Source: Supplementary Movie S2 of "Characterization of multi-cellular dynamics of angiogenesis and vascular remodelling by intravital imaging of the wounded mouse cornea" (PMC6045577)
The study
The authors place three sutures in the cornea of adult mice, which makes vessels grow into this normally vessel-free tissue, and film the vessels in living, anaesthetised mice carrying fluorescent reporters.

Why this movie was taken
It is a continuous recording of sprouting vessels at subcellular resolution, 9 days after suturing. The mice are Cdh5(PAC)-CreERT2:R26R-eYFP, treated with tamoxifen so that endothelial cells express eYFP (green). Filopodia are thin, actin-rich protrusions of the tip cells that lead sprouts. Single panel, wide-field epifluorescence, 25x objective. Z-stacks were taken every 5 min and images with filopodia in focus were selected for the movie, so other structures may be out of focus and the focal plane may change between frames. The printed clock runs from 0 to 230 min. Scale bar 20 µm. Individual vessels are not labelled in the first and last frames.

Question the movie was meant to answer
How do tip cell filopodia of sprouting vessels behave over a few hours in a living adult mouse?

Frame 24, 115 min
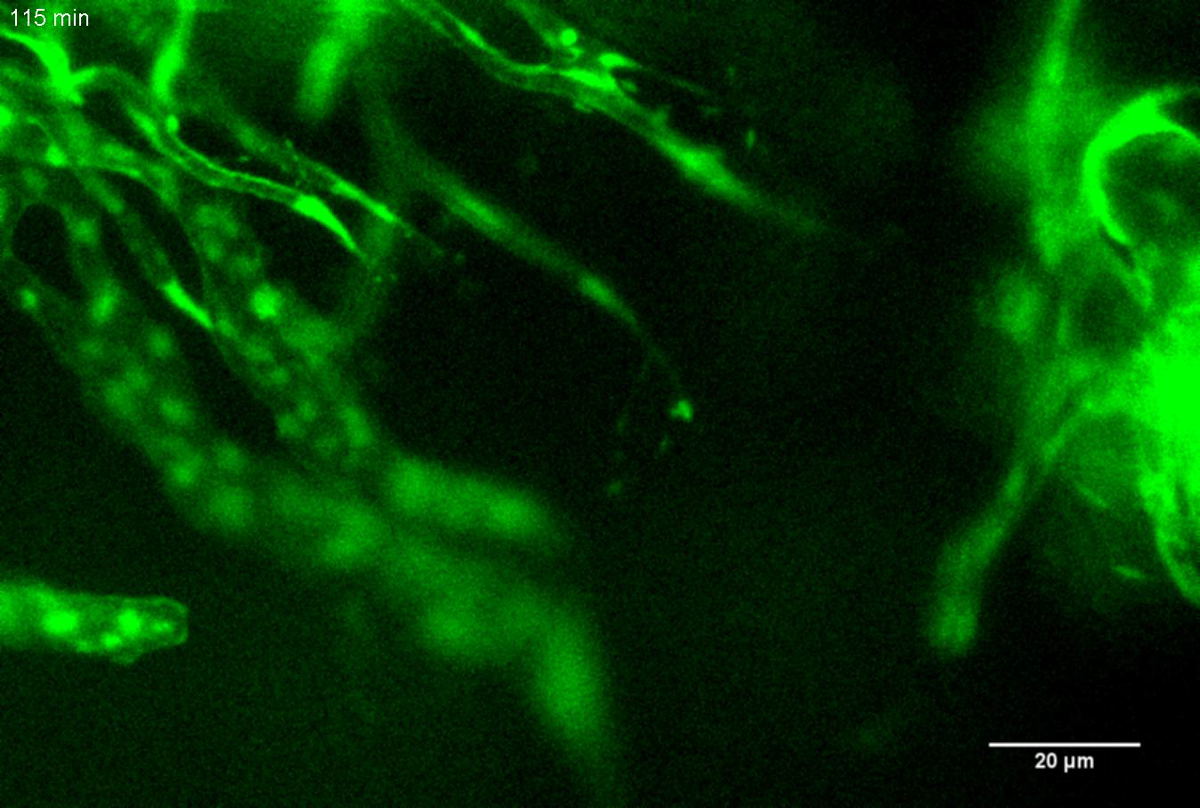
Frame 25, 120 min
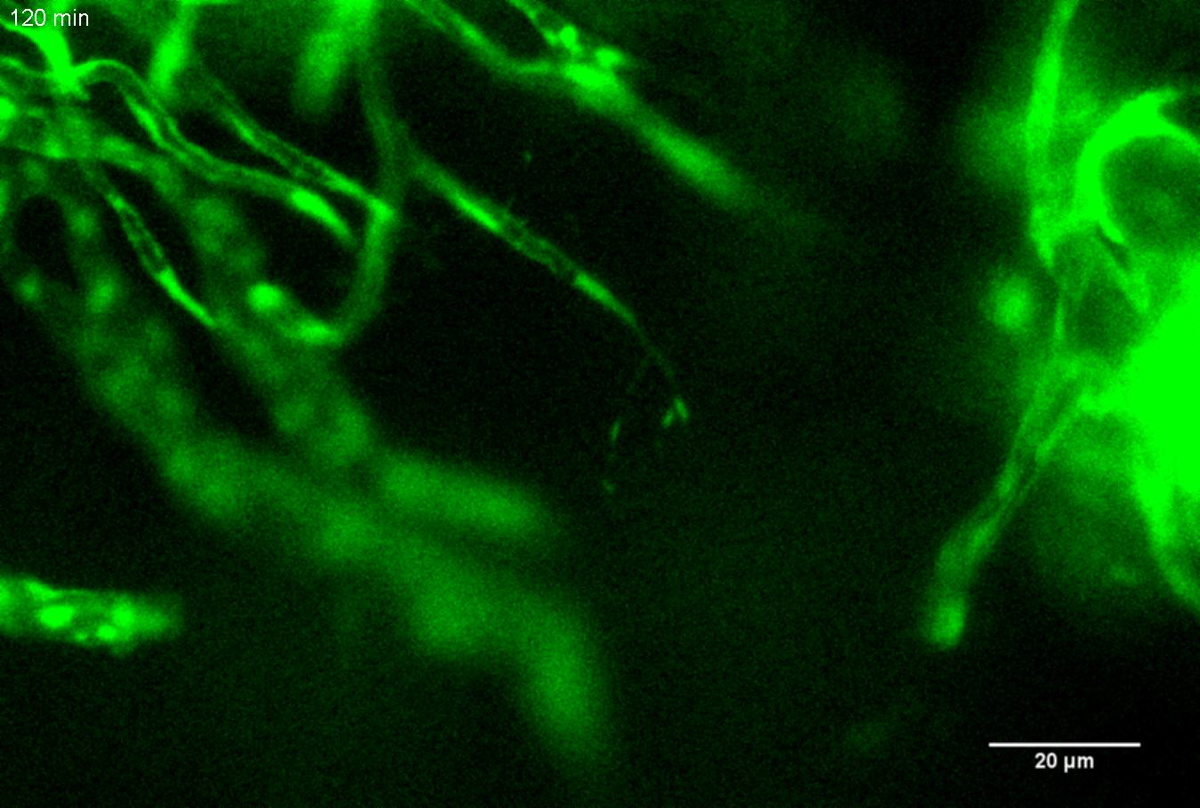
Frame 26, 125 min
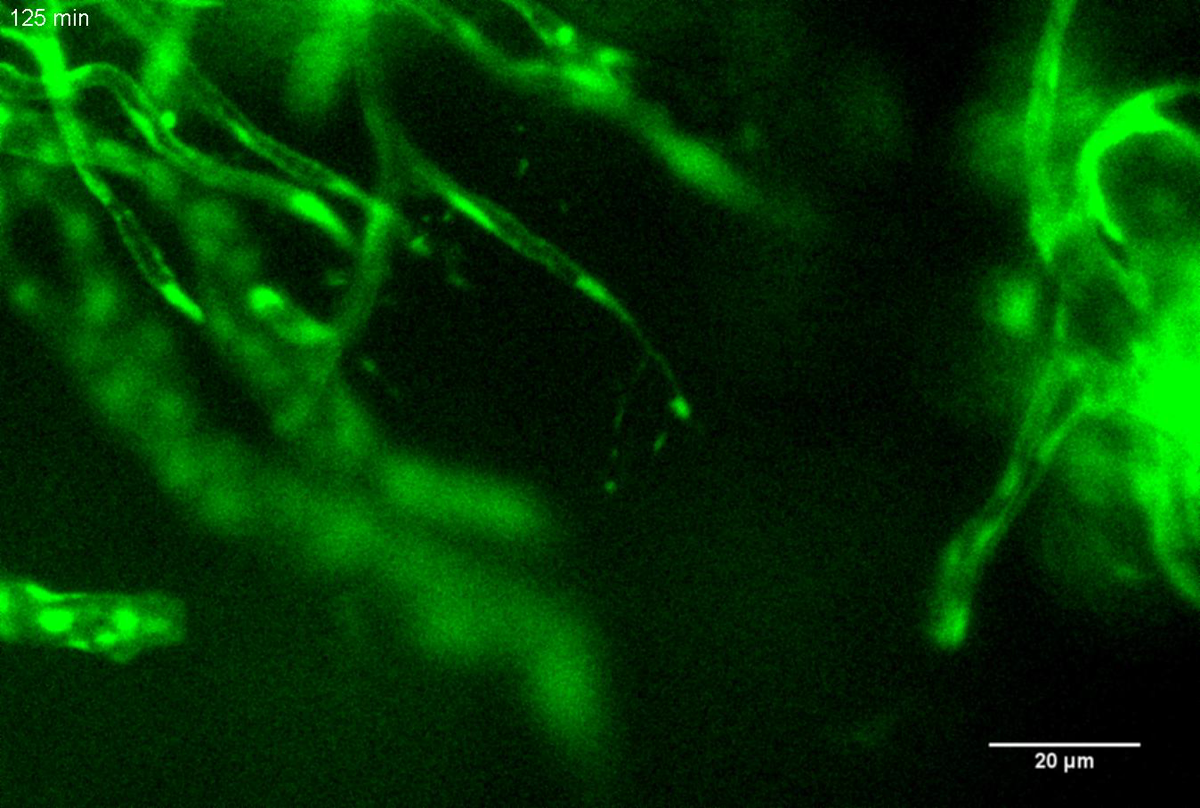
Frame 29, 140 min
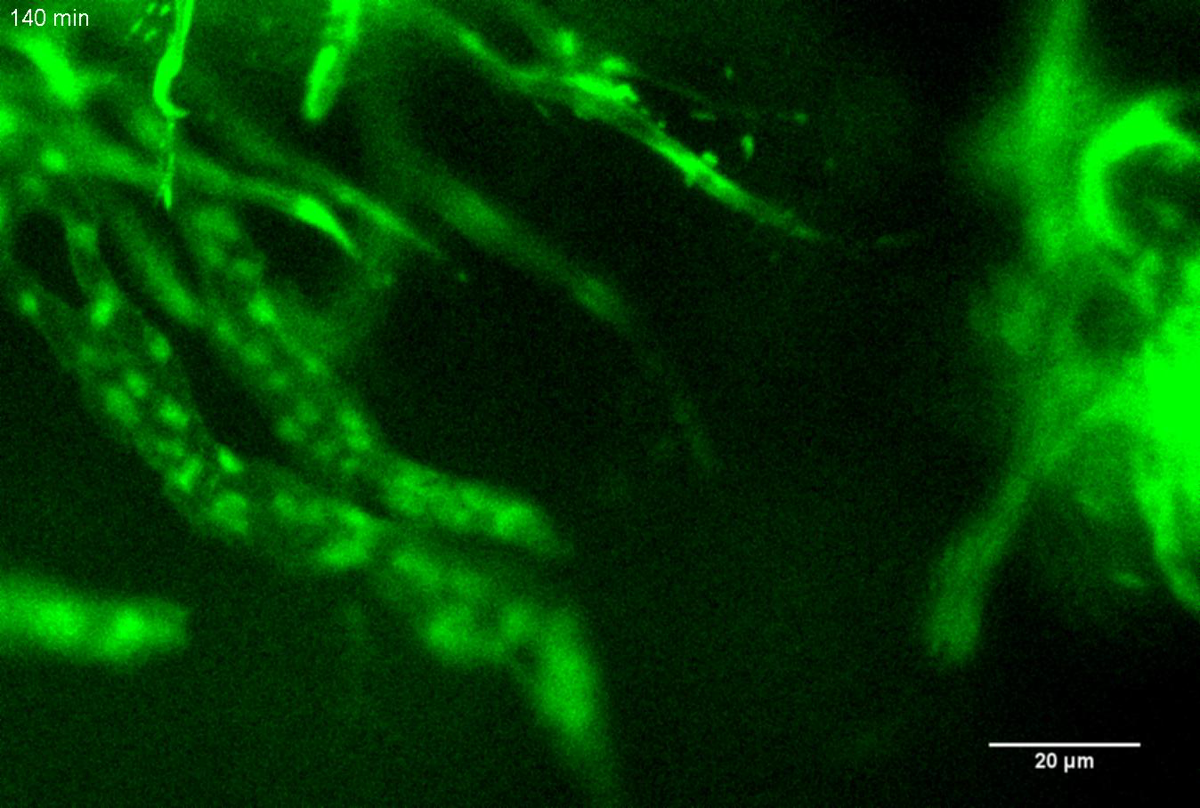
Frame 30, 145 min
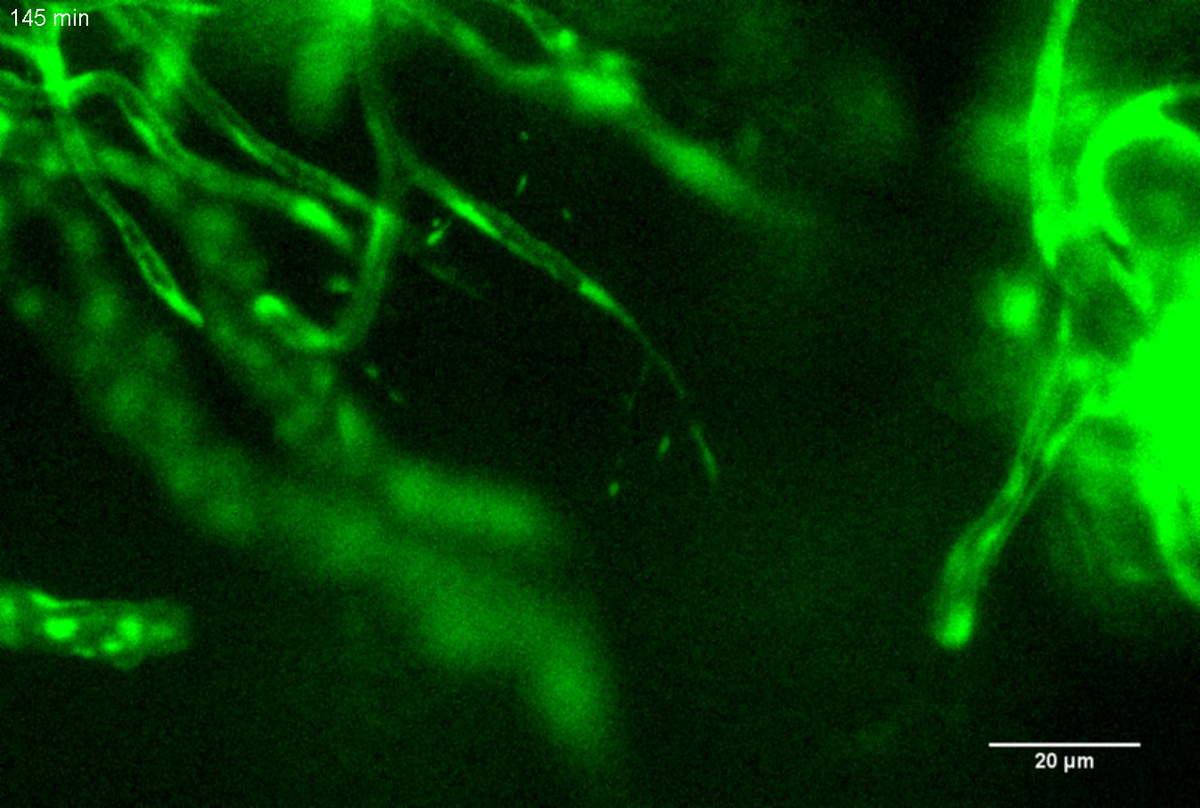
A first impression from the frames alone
A filopodium dormant for two hours restarts just after its side branch collapses, using up its end bead. The V formed by this arm's end and its side branch closes into one rounded body by 115-125 min. The arm then extends from about 10 to nearly 19 µm by 145 min, and the old end bead vanishes as a bright segment fills the new stretch. This order suggests that the bead is a store of membrane or cytoplasm, or a stalled growing end that takes back side-branch material before restarting. The sequence is visible; the causal link is inference from one event. Tilt into focus may add to the apparent length.

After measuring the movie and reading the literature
Stalled vessel-tip filopodium regrows as its bead empties
In one living mouse cornea, one thin feeler of a growing vessel kept its length for two hours and then nearly doubled it in about 20 minutes while the light of its bright bead faded and a similar amount appeared in the new stretch; its side branch, said to have collapsed, survived.

Neither the cause nor the identity of the moved material can be tested here: there is one restart, on one of three measurable arms of one tip cell, with one selected plane per time point and no actin or membrane label.

The pause and the regrowth are real. After aligning frames on the sprout stalk, the shorter arm's tip stays 9.5–11.5 µm from the fork for 120 minutes. It then stands at 11.1, 13.9, 16.8 and 18.8 µm at 125, 130, 135 and 145 minutes. Refocusing is the main threat. The 130-minute frame closely matches later planes elsewhere in the image (correlation 0.86–0.89), yet the new stretch is still nearly empty. Tilt alone does not explain the growth.

The bead empties as the arm grows. From 125 to 145 minutes the old bead region falls through 45, 40, 30, 14 and 2 thousand units, while the new stretch rises through 2, 6, 11, 22 and 37 thousand. Including the side branch, the sum stays near 45–55 thousand. Some emptying happens during growth, so the first reader's "using up its end bead" is fair as description. That the same material moved is inferred. Against it, focus alone cut the sum from 54 to 30 thousand between 90 and 95 minutes, and the 140-minute frame is blurred.

The claimed trigger fails. The side branch does not collapse. Its old bead merges optically with the main bead, but a new distal bead is measurable by 110–115 minutes, clear by 125 and lasting. The authors' Figure 5C labels this branch, 2.1, at 150 and 200 minutes. The bead region is also no brighter just before the restart than at 70–90 minutes, so no extra store is apparent.

Other swellings behave differently. Three of five tracked, on two of three arms, drift back towards the cell at 0.05–0.12 µm per minute; two barely move. Focus measures do not remove the drift, but a steady depth drift along tilted processes could still imitate it, and one swelling jumps by about 1 µm on refocusing. This is a lead only.

The paper reports extension, branching and regression. Its Figure 5C samples this event at 100 and 150 minutes; Figure 5D, Figure 1 and Supplementary Figure 1 add no measurement of it. The nearest known result is repeated filopodial elongation driven by myosin X in cultured cells. What is left is one in vivo example with a long pause and an emptying bead. Full stacks with membrane and actin labels, over many filopodia, would decide whether swellings feed growth.

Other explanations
1) Tilt or refocus reveals an existing stretch: for, planes shift near 95, 120 and 140 min; against, stretch nearly empty in plane-matched frame 27, stepwise growth. 0.1.
2) Side-branch material feeds the restart: for, the old side bead merges with the main bead before it; against, the bead region does not rise above its earlier level (43-53k at 70-90 min, 44-45k at 110-125 min) and the new side-branch bead gains up to 11k over the same period. 0.1.
3) Bead material is lost or returns to the cell and new signal arrives independently: for, swellings on other arms move backward; against, gain and loss match in time and size and no bead is seen going back on this shaft. 0.15-0.2.
4) Damage or fragmentation into beads: broken-looking shafts and new dots after 95 min fit; continued extension and faint links between beads do not. 0.1, not excluded.

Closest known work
Nearest: PMC5651867 (opened in passages), myosin X-driven multi-cycle elongation: tip slows or retracts, then extends again from the tip adhesion. Same: pause and second extension. Differs: cultured cells, overexpressed myosin X, about 2.4 um steps, adhesion proteins. Left as new: one in vivo adult tip-cell example with a two-hour pause and signal passing from a swelling to the new stretch.
PMC8960877 (opened): bead transport by retrograde actin flow, 150 nm/s; here 0.7-2 nm/s. PMC8910162 (opened): endothelial filopodia live about 230 s at 40-50 nm/s; these arms last 230 min. PMC10585809 (opened): macrophage filopodial tip vesicles, no restart. PMC2682576, PMC7934951, PMC4528263 (opened): this sequence not in the passages read. PMC3496552 (abstract only): vesicles near endothelial tip filopodia.

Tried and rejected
Side-branch collapse as trigger: branch persists with a new distal bead before the restart. Focus as sole cause: plane-matched frames differ. My own first claim that the bead empties only after the growth: withdrawn, because per-frame signal shows loss from 130 min on, during growth. My earlier claim of two backward drifts on 2.1: narrowed to one clear drift. Restart on the other arms: arm 1 shows none; 2.1's extension from about 5 to 7.4 um at 95 min coincides with refocusing and is not counted. Fixed-box signals on arm 1 failed from vessel haze and were replaced by cross-path background. Positive control: arm 1 lengthening from 9 to 18 um in 0-25 min is detected. A check failed on syntax; rerun as a check.

